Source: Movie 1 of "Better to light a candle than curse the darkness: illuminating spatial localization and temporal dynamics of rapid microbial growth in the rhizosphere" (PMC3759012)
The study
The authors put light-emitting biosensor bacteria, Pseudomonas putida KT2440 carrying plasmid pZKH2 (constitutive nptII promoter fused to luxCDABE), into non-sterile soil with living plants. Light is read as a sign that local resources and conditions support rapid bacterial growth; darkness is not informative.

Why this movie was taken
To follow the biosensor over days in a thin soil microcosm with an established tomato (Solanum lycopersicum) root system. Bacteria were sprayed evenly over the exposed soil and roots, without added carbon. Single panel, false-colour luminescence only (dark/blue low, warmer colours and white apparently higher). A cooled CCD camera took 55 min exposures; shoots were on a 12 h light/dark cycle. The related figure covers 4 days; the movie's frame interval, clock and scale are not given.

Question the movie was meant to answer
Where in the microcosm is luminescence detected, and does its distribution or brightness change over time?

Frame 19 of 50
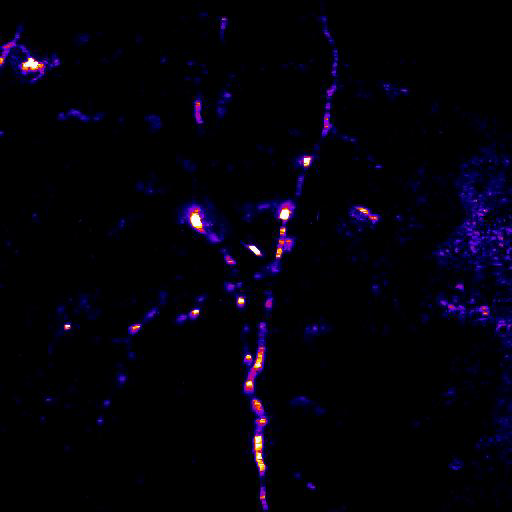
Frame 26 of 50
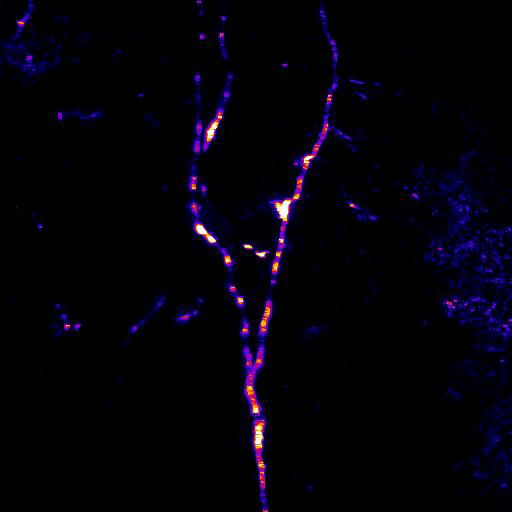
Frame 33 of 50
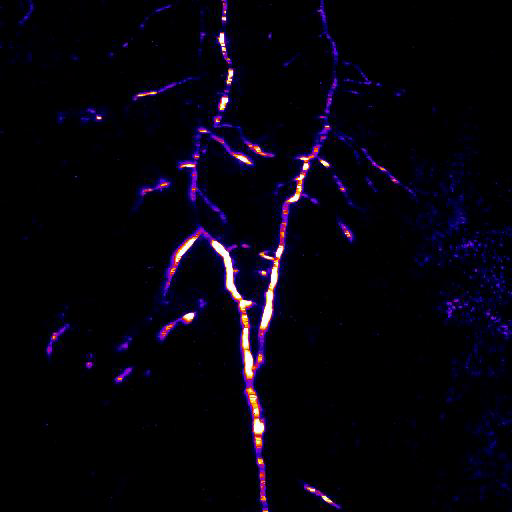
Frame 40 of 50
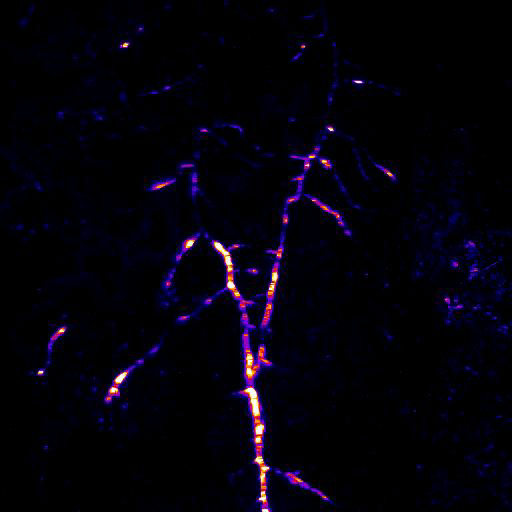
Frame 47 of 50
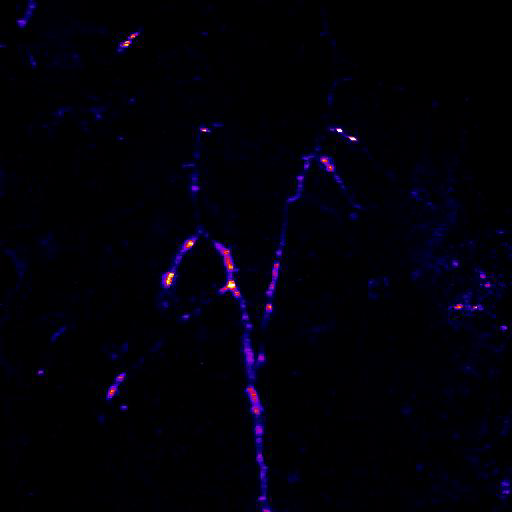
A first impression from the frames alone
The crest of root-fed activity travels down both root axes in parallel. Seen: around frames 26-29 the strongest light is on the upper-left strand and the upper right axis. By frames 31-34 it is on the middle of both axes, and by frames 36-38 on the shared lower stretch, while the upper axes have broken into dim beads. The notes record single failures and late peaks, but not one ordered sequence on both axes. Known: exudation depends on carbon delivered through the plant, and thin soil can dry or re-aerate from an exposed edge. Inference: two axes in step suggest a shared driver, such as a pulse of shoot-derived carbon, an age gradient along the root, or a drying or oxygen front, more than independent local depletion. Exceptions: the upper-left strand first lights at its lower end and then upward, and the lower stretch was already beaded and bright at frame 14.

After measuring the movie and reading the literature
Root-side bacterial light peaks later lower down
In one tomato plant, light from bacteria beside two roots tended to peak and fade later lower down, at similar times on both roots, which is a wave the authors already describe.

The tests that would settle the cause (shaded shoots, inverted chamber, moisture and oxygen maps, raw unsaturated data, more plants) cannot be run. Several that could be run went against a clean travelling crest.

The first reader saw the brightest bacterial light move down two tomato root axes together. In outline this is there, in one plant and one crest. Above the junction I divided each axis into 13 bins. The five lower bins all peak at frame 32 or later on the left and 33 or later on the right; seven of eight upper left bins peak by 31 and eight of eight upper right bins by 32. The shared stretch peaks at 36-37.

The order is coarse. From bin to bin, peaks move earlier almost as often as later. The left trend does not beat a circular-shift null, and vanishes where pixels never saturate; the right trend survives both. The upper-left strand peaks from bottom to top. Off-axis roots show no depth trend in 24 pieces, and only 4 of 9 laterals peak later toward their tips. Whether starts are ordered cannot be told: many right-axis starts precede the window.

The better-supported part is that the axes agree. At equal depth their peaks fall within two frames in 12 of 13 bins, and agreement remains after removing the depth trend (rho 0.58-0.85). The null is borderline (p 0.04-0.08), and light spill near the junction may help.

The authors already report this wave. They write that tomato light progressed "in acropetal waves along root axes" and was not diel. Figure 9C shows both axes dimming from above. The matched timing of the axes is visible there but not stated in the passages read.

No cause is shown. The most economical reading is a shared rise and fall of root-fed growth that ends earlier in older root (45%, inference). A shoot-carbon pulse is not excluded, but maize tracer reaches roots in minutes, whereas this crest takes roughly half a day on a clock matched by eye. A soil front is weakened by the off-axis result. Chance alignment of local depletion remains possible, and the authors warn that darkness is uninformative.

Six searches listed no other report of such waves on paired roots, though only titles and openings were seen. What is left as new is a modest measurement on a published observation.

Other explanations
1. Pulse of shoot carbon travelling down both axes (15%). For: matched timing; uncensored right starts are ordered. Against: upward upper-left strand; left starts only weakly ordered. In maize, tracer reached the root in 10-15 min, much faster than this crest, which takes about 6-7 frames (roughly 12-14 h on a clock matched by eye). Shading not tested.
2. Drying or oxygen front from above (10%). For: depth order on the two axes. Against: 24 off-axis pieces show no depth trend; in frames 11-13 soil light faded in the centre and left first, without a clear top-down front. Moisture and oxygen not measured.
3. Independent local depletion or grazing that happens to align (20%). For: left null not rejected, hotspots, 5 later/4 earlier steps. Against: detrended left-right rho 0.58-0.85.
4. Saturation, display or light spill near the junction making the order look cleaner (10%). For: left trend lost in unsaturated pixels. Against: right trend survives.

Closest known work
PMC3759012 (opened): nearest result and the same run. Same: acropetal waves along root axes. Left as new: only the numbers, the equal-depth match of two axes (12 of 13 bins), and the exceptions.
PMC12331955 (opened): maize 11C imaging. Similar: tracer later disappeared at the bases of some roots while persisting at tips, and internal carbon tracked rhizodeposition. Differs: minutes to 2 h, maize, tracer inside roots, no bacterial light wave.
PMC7906986 (not opened, abstract): microbiota along the maize root axis, sampled destructively.
PMC7371648 (not opened, opening): lux proline biosensor on pea roots.

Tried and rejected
- "Mainly a switching-off, with unordered starts": my own earlier reading, withdrawn. Right starts are censored in 8 of 13 bins in the window used, and the uncensored ones are ordered.
- "Off-axis roots follow depth too": withdrawn. Pooled pixel medians suggested it, but 24 separate pieces show no trend.
- Fire-LUT inversion: poor fit, replaced by RGB sum.
- Ordinary Spearman p on neighbouring blocks (peak rho 0.83 left, 0.86 right including the shared stretch): inflated by autocorrelation and by counting the shared stretch twice.
- Brightness-weighted depth moves up before down (left 354 to 244, then 378).
- Laterals base to tip: 4 of 9 positive.
- Right soil patch as control: few pixels, split early and late.

